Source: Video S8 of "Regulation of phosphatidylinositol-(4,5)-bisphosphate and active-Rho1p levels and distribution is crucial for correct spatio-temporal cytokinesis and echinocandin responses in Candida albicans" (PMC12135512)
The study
The authors ask how the plasma membrane lipid PI(4,5)P2 relates to cell division and to the response to echinocandin drugs in the yeast Candida albicans. They film live cells carrying fluorescent tags, both mutants affecting PI(4,5)P2 regulation (irs4, inp51) and wild-type cells given the drug.

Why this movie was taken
It belongs to the drug-exposure part. The cells are wild type (SC5314 background), in rich YPD medium with caspofungin at 4 times the minimum inhibitory concentration; caspofungin blocks synthesis of cell wall 1,3-β-D-glucan. Green is CaPHx2-CaGFP, a PH-domain probe that binds PI(4,5)P2. Red is MYO1-CaRFP, tagged type II myosin heavy chain (Myo1p), a main component of the contractile ring. It is a single merged confocal view of live cells fixed to a glass-bottom dish. The matching figure uses images 5 min apart, labelled 5 to 160 min. No clock or scale bar is visible in the frames checked. The file opens with a text title card.

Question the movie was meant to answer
During caspofungin exposure, where are PI(4,5)P2 and Myo1p over time, and how do the cells bud and divide?

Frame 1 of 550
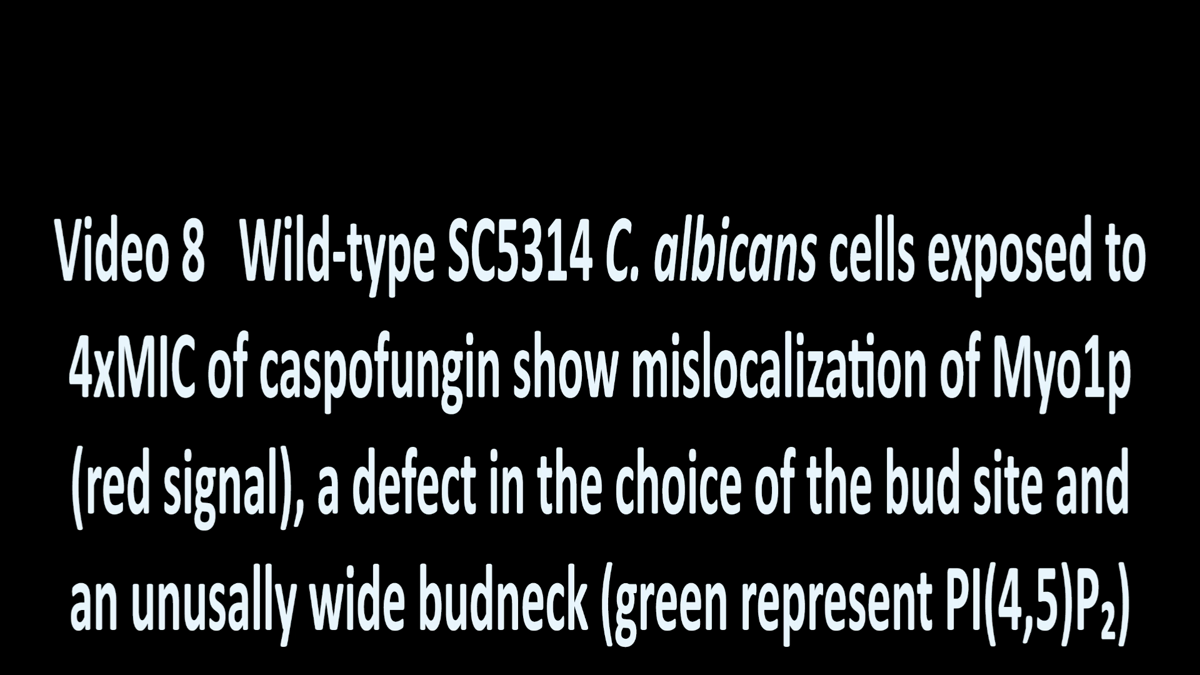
Candida albicans yeast cells divide by budding, which requires wall growth, membrane signalling and cytokinesis to act at the same place. In other work on budding yeasts, landmark proteins and Cdc42 pick the bud site and septins mark the neck. Myo1p gathers there as a ring, which constricts after mitosis while chitin synthases build the primary septum behind it. PI(4,5)P2, in the inner leaflet of the plasma membrane, helps anchor septins, exocytic machinery and Rho1 regulators. Rho1 in turn activates both the glucan synthase and the cell wall integrity pathway.

Caspofungin blocks that synthase, so new wall, made mostly at the bud and septum, should be weakest where growth is fastest. In other work C. albicans answers echinocandins with PKC signalling and extra chitin [PMC2271054]. The experiment asks whether this stress also displaces PI(4,5)P2 and Myo1p, and with them bud placement and division.

The cells cannot be read yet, because this frame is only a title card. It announces mislocalized Myo1p, faulty bud-site choice and wide bud necks, the authors' conclusions, to be checked against the cells. The comparison matters: in the wild-type cells that the study shows as normal, a growing bud carries two Myo1p pools, a faint band across the neck and a brighter cluster near the tip. Myo1p away from the neck is therefore not abnormal by itself.

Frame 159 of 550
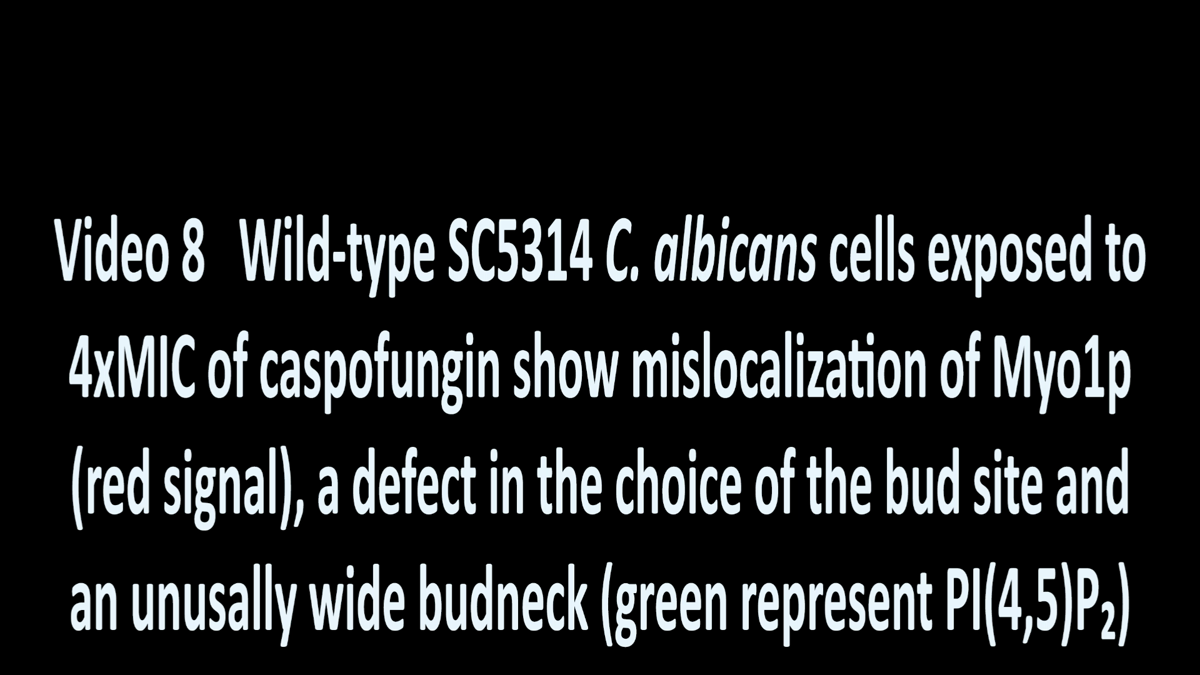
The cells' response to caspofungin still cannot be read, because the title card is unchanged through frame 159 and no yeast has appeared. These frames therefore count as no drug exposure time: the lack of change says nothing about whether budding, PI(4,5)P2 or Myo1p is stable, and the 5 to 160 min course must begin later in the file.

When cells appear, the first thing to settle is their starting state, since necks and Myo1p rings built before the drug acted could look normal even if later ones fail. The most informative cells will be those that start a bud under the drug, because their neck and septum must be made while glucan synthesis is blocked.

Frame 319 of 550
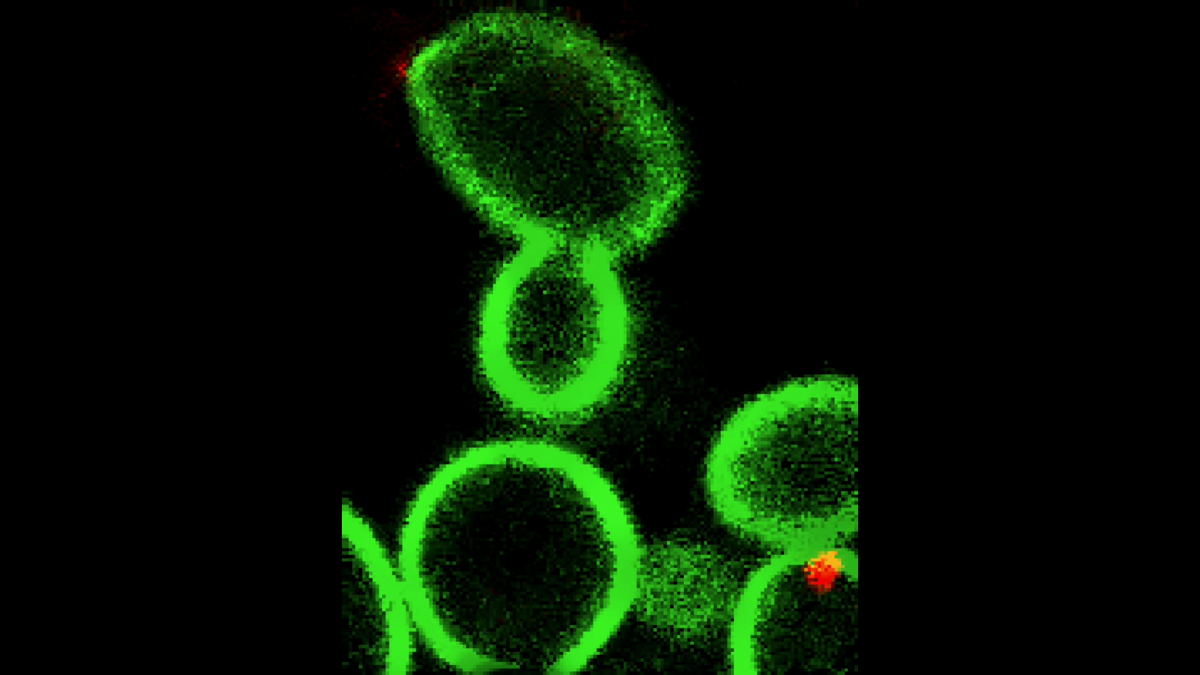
The cells are budding, with the plasma membrane still rich in PI(4,5)P2: the probe outlines each cell and leaves the interior dim. An oval mother carries a medium-sized bud, and their membranes run into each other through an open neck, so cytokinesis has not closed it in this plane. The bud's stronger signal could mean PI(4,5)P2 enrichment where secretion and wall growth are concentrated, but the mother's blurred rim suggests it lies partly out of focus.

Myo1p is not detectable at that open neck. A faint trace sits at the mother's opposite end, too weak to call a ring. The one strong Myo1p signal is a compact patch just inside a neighbouring cell, where it meets another cell. This could be a displaced cluster, or a ring at a neck caught obliquely or late in constriction.

Because this is the first view of cells and carries no clock, it cannot show whether caspofungin caused this arrangement. Whether Myo1p reaches the open neck, and whether that neck closes, will be the test.

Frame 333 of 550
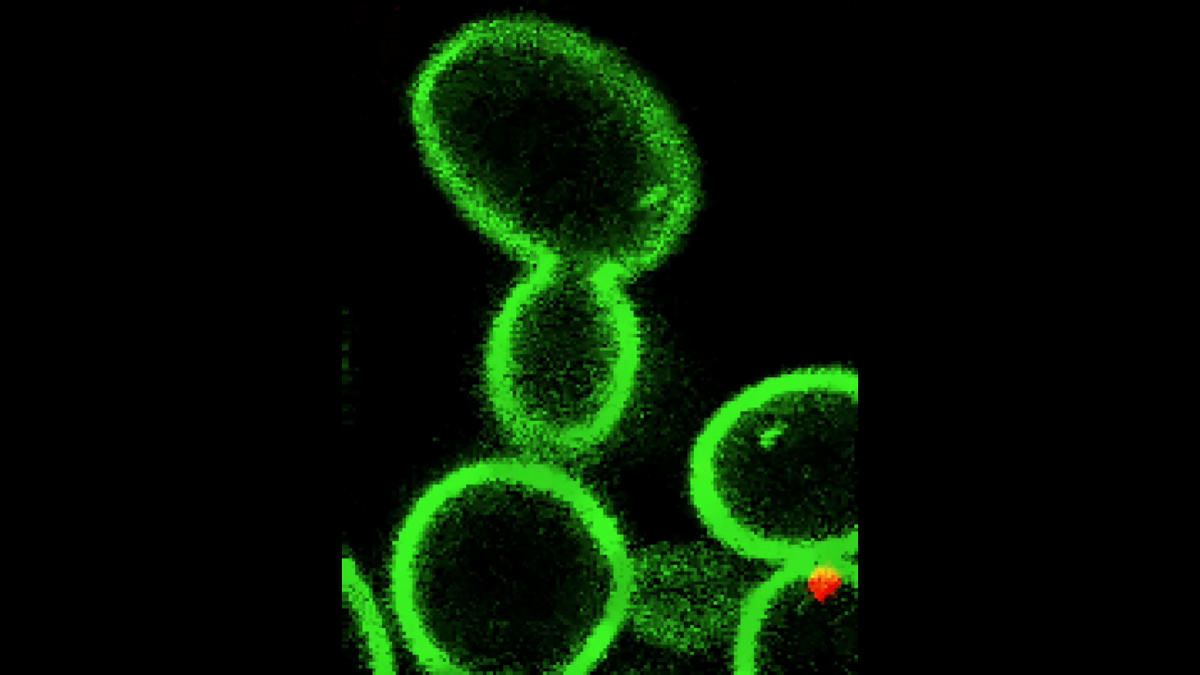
The bud is growing while its neck stays open, so caspofungin has not stopped membrane and wall delivery in this cell. Over two image steps, about 10 min if images are 5 min apart, the bud widens by roughly a tenth and its interior enlarges, while the mother hardly changes between the last two images. A sharper focus probably adds to the apparent gain. A speck of Myo1p appears briefly at one side of the open neck, too faint to call a ring.

The cells keep most of their PI(4,5)P2 at the plasma membrane, but some probe now gathers inside. In the latest image, a small spot lies just beneath the mother's membrane, near the bud, and another in the neighbouring cell above the Myo1p patch. In other work caspofungin makes septins accumulate at PI(4,5)P2-rich membrane sites in C. albicans [PMC12173370], so these may be membrane infoldings or early endocytic structures under wall stress. Seen in one plane at one moment, they need to persist before that reading is safe.

The Myo1p patch at the neighbouring contact persists with little change in strength. The faint trace at the mother's far end has gone, so it was probably noise. The mother's sharper rim makes focus the likelier reason the bud looked enriched.

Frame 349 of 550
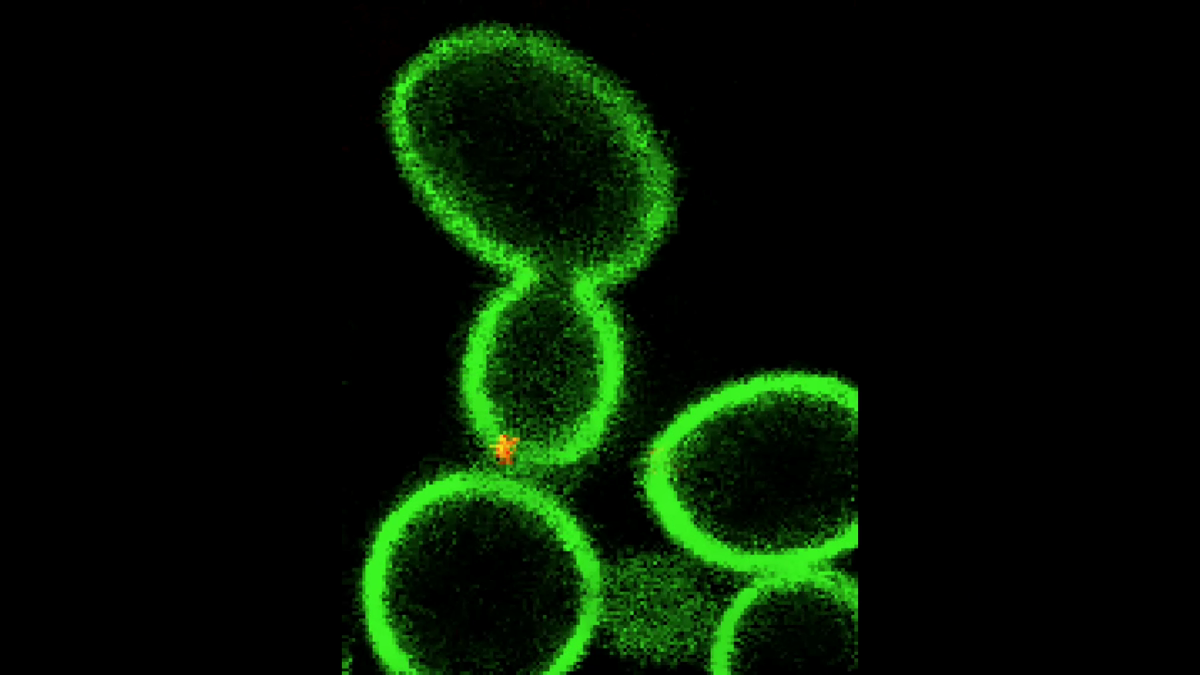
The bud now carries a compact Myo1p cluster on the membrane near its tip, while the mother–bud neck stays open with only a faint Myo1p trace, mainly on one side. This is less odd than it looks: in the study's normal wild-type cells, growing buds also hold a bright Myo1p cluster near the tip, together with a dimmer band across the neck. The tip cluster probably marks polarized growth here, and the bud is still enlarging. What may differ is the neck, where Myo1p is barely visible, although a single plane would cut a weak ring into just two small spots. The cell to the right tapers toward the group and shows a very faint Myo1p trace at that pole, possibly an early bud site.

The Myo1p patch at the neighbouring contact has disappeared within one image step, which fits a ring finishing constriction but also loss from the focal plane.

The internal PI(4,5)P2 spots are gone and the rims remain continuous, so the spots were short-lived or left the plane; lasting redistribution is not supported so far.

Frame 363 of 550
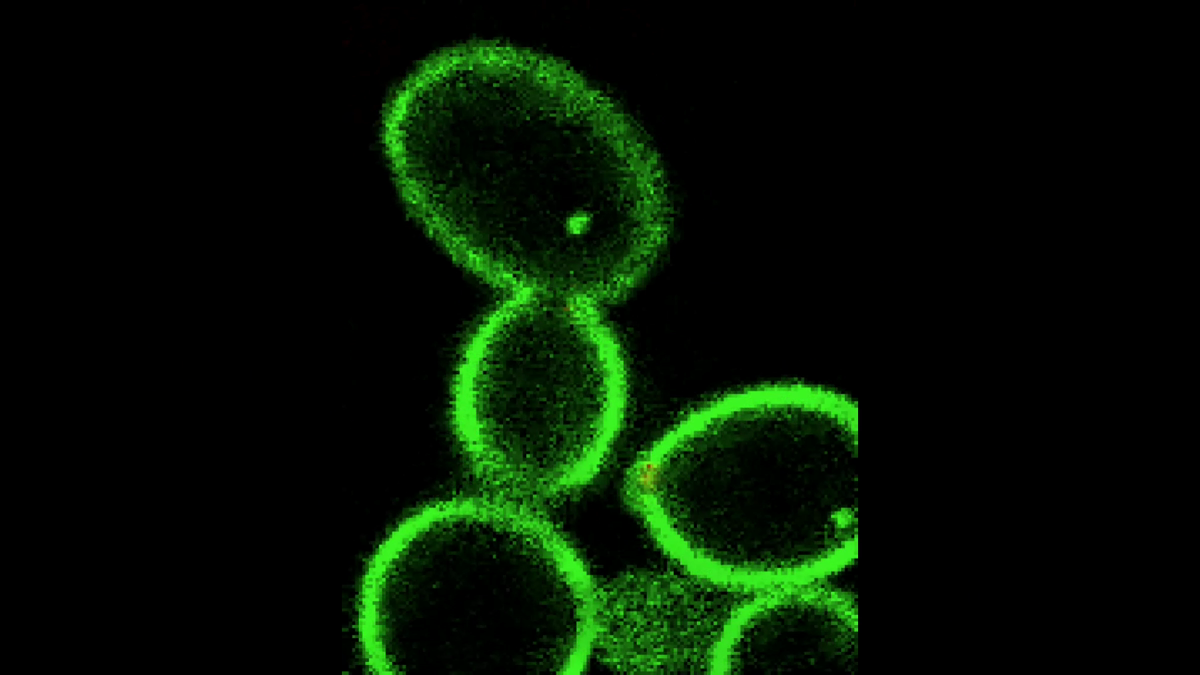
The right-hand cell may be starting a bud under the drug. Myo1p first gathers as a distinct cluster at its tapered pole, then a small, dimmer PI(4,5)P2-lined swelling projects there, with weaker Myo1p left at its base, where a neck would form. That supports the guess of a bud site, but the swelling is too slight to tell budding from a tilt of a pointed cell. The drop in Myo1p could mean a spreading ring or a change of plane.

The older bud keeps widening, to more than a quarter over its first size. Its tip-side Myo1p cluster lasts one more image, then vanishes; in normal wild-type buds of the study the tip cluster also dims and brightens between images, so loss from this plane is as likely as disassembly. The mother–bud neck remains open, with only a speck of Myo1p on one side. Its opening is a little under half the bud's width, close to the necks of those normal cells, so this neck is not clearly too wide.

Internal PI(4,5)P2 spots return in the mother and the right-hand cell, so they recur rather than being a single event. They may be brief membrane invaginations, although most probe stays at the surface.

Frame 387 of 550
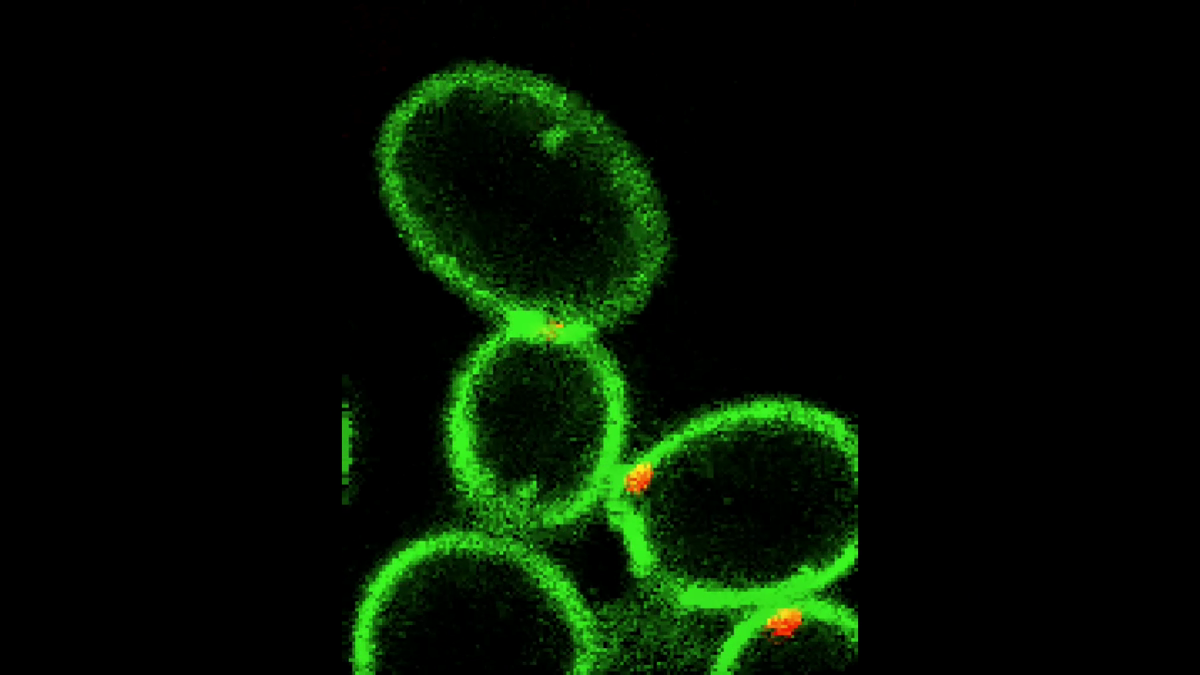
The mother and bud are now closing their neck, so caspofungin has not abolished cytokinesis here. Myo1p first shows as faint spots on both sides of the open neck, as expected of a ring cut in cross-section. One image step later only very faint traces flank a neck that is still open, and one further step on, Myo1p is a single speck within the former gap and dense PI(4,5)P2 spans it. Ring constriction with membrane ingrowth probably explains this, completed within about 5 min if that is the image interval, though a focus shift could exaggerate the abruptness. The dense band may partly be two membranes lying together, and septum wall itself is unlabelled. The earlier specks at this neck therefore probably belonged to a weak ring. A neck band dimmer than the other Myo1p clusters is also seen in the study's normal wild-type cells.

Myo1p is stronger away from this neck. The right-hand cell holds a persistent one-sided cluster beside its bulge, which has barely grown, so productive budding is less certain. Another cluster returns at the lower contact, and the bud-tip cluster reappeared only briefly.

PI(4,5)P2 also thickens along the right-hand cell's flank, then looks interrupted, suggesting uneven membrane organization under wall stress or a change of plane.

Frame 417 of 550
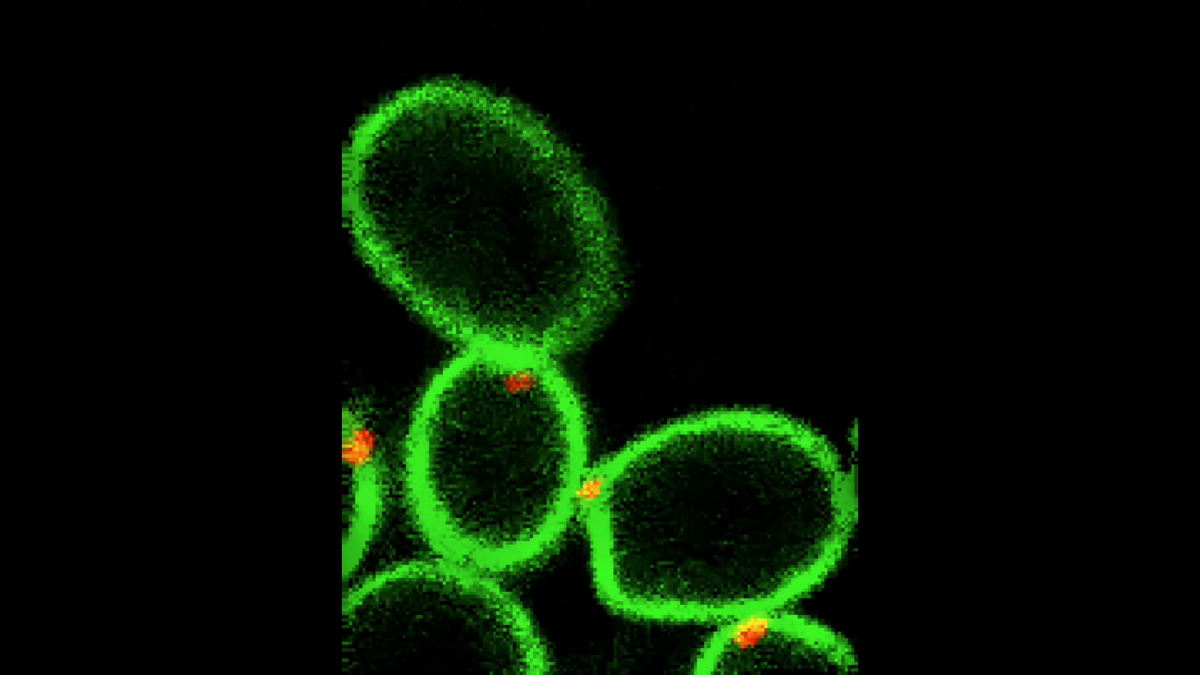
The mother and bud now appear separated by membrane: PI(4,5)P2 spans the former neck in every image, though its density varies, so closure was more than a momentary change of focus. Caspofungin has therefore not prevented ingression here, although this cannot show whether a sound septum wall lies between the cells.

Myo1p in the daughter does not end with the ring. It is lost from the neck, returns as a strong off-centre cluster there, next appears away from the rim within the bud's outline, and finally sits just beneath the closed neck. In the study's normal wild-type cells the neck band also vanishes, after which a bright cluster arrives at the neck from the daughter's tip. The cluster seen here is thus more likely that second Myo1p pool, repolarized to the division site, than a ring that failed to disassemble. One plane cannot prove it is one moving cluster.

The right-hand cell's Myo1p stays at its tapered pole, shrinking at the end, without producing a growing bud, so bud emergence there now looks doubtful. Its flank PI(4,5)P2 is continuous again, and the mother's internal spot persists for several images before vanishing. A strong Myo1p cluster also appears in a left-hand neighbour, on the side facing the bud.

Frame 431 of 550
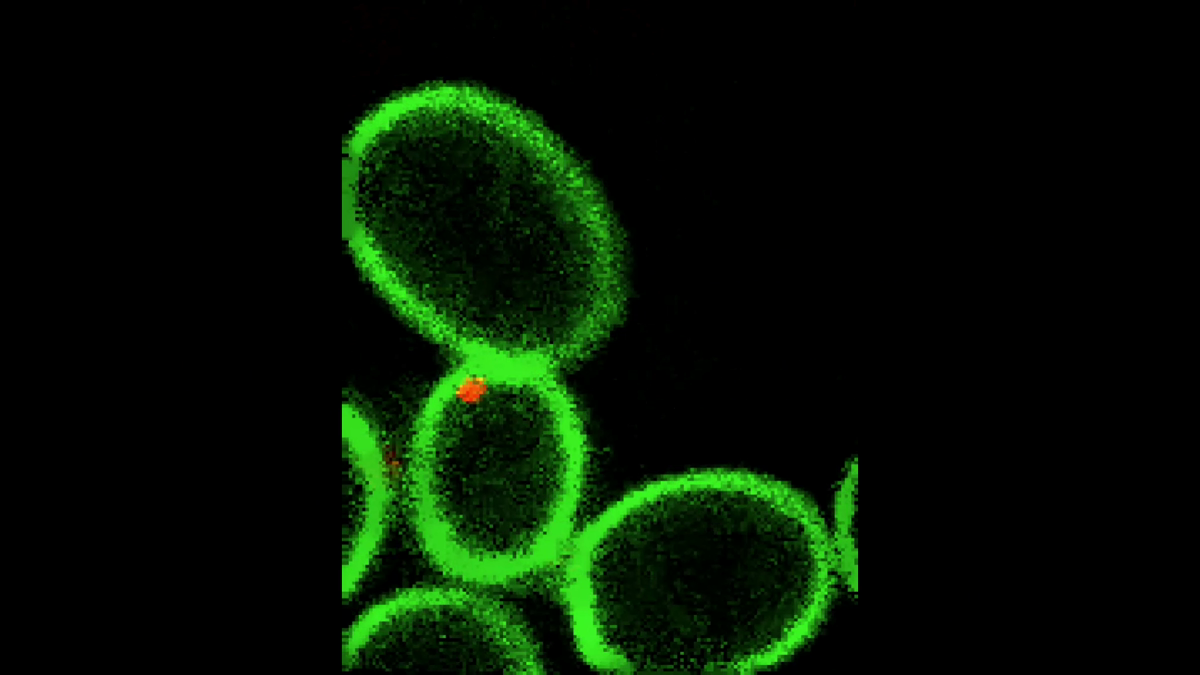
The daughter keeps Myo1p beside its closed neck. The cluster first stretches from the neck membrane into the daughter's interior, then becomes a compact spot on the opposite shoulder of the neck, just inside the rim. Dense PI(4,5)P2 still spans the neck, further supporting membrane closure. In the study's normal wild-type cells a bright Myo1p cluster likewise sits at the neck and then at its shoulder after division, so this placement does not by itself show a drug defect. A new bud site beside the old division site is possible, but wild-type C. albicans yeast is described as budding in a bipolar pattern [PMC4881018], and no outgrowth is visible. Movement of one cluster and replacement by another look alike at this sampling.

The right-hand cell loses Myo1p from its tapered pole, first fading to a speck and then disappearing, without a bud having grown. The cell also shifts relative to the daughter and its pole looks rounder, so tilting may hide the site, though the fading began before the shift. An abandoned bud site is plausible. The left-hand neighbour's strong cluster likewise drops to a faint trace.

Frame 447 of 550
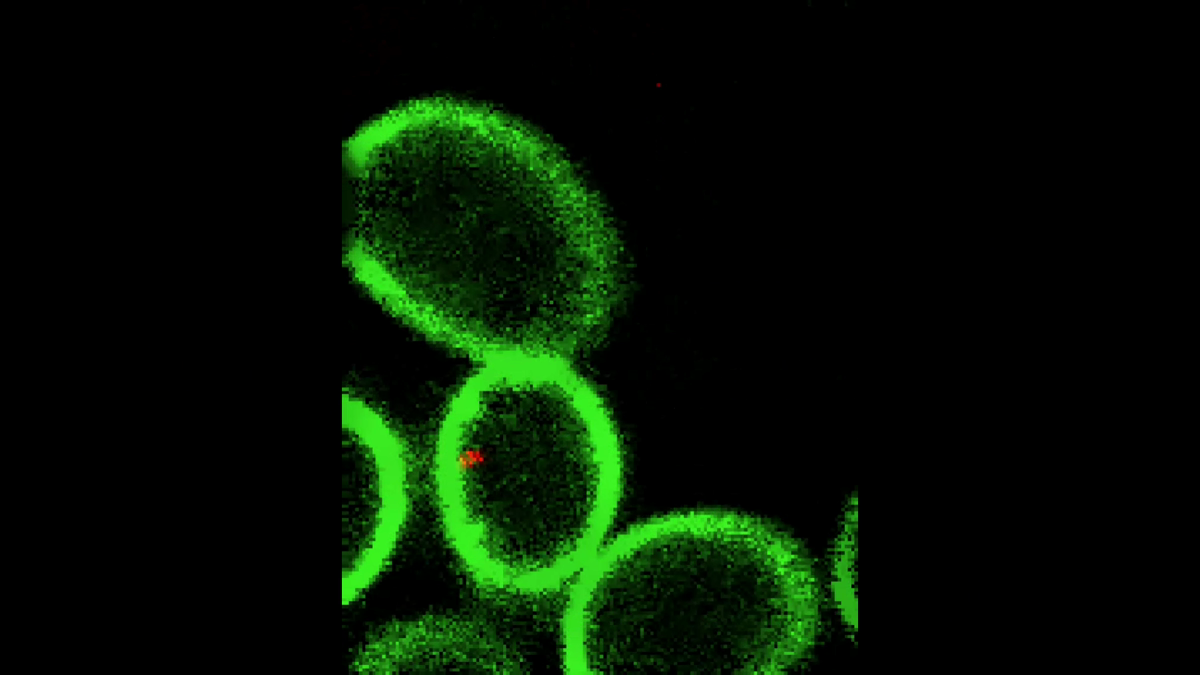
The daughter's Myo1p is travelling away from the old division site. The cluster leaves the shoulder of the closed neck, next lies further down the same side just inside the rim, and ends smaller near mid-flank. No outgrowth appears, so a bud beside the old neck is now less likely. The study's normal wild-type daughters show a similar passage, from neck to shoulder to flank, before they rebud at the far end, so this probably is a polarity-linked Myo1p pool relocating, perhaps carried by cortical actin, rather than wreckage of the division ring. Separate clusters coming into focus remain possible, but simple rolling about the neck-to-tip axis would not carry the cluster away from the neck.

The neck keeps its dense PI(4,5)P2, so membrane closure holds. The daughter's width has hardly changed since closure, in contrast to its steady enlargement before, so growth seems paused. A PI(4,5)P2 spot appears inside its far end and is gone one image later, when the rim shows small inward thickenings on the Myo1p side. The daughter thus joins the other cells in forming brief internal spots, probably shallow membrane infoldings. The left neighbour's Myo1p trace is lost, and the right-hand cell's has not returned.

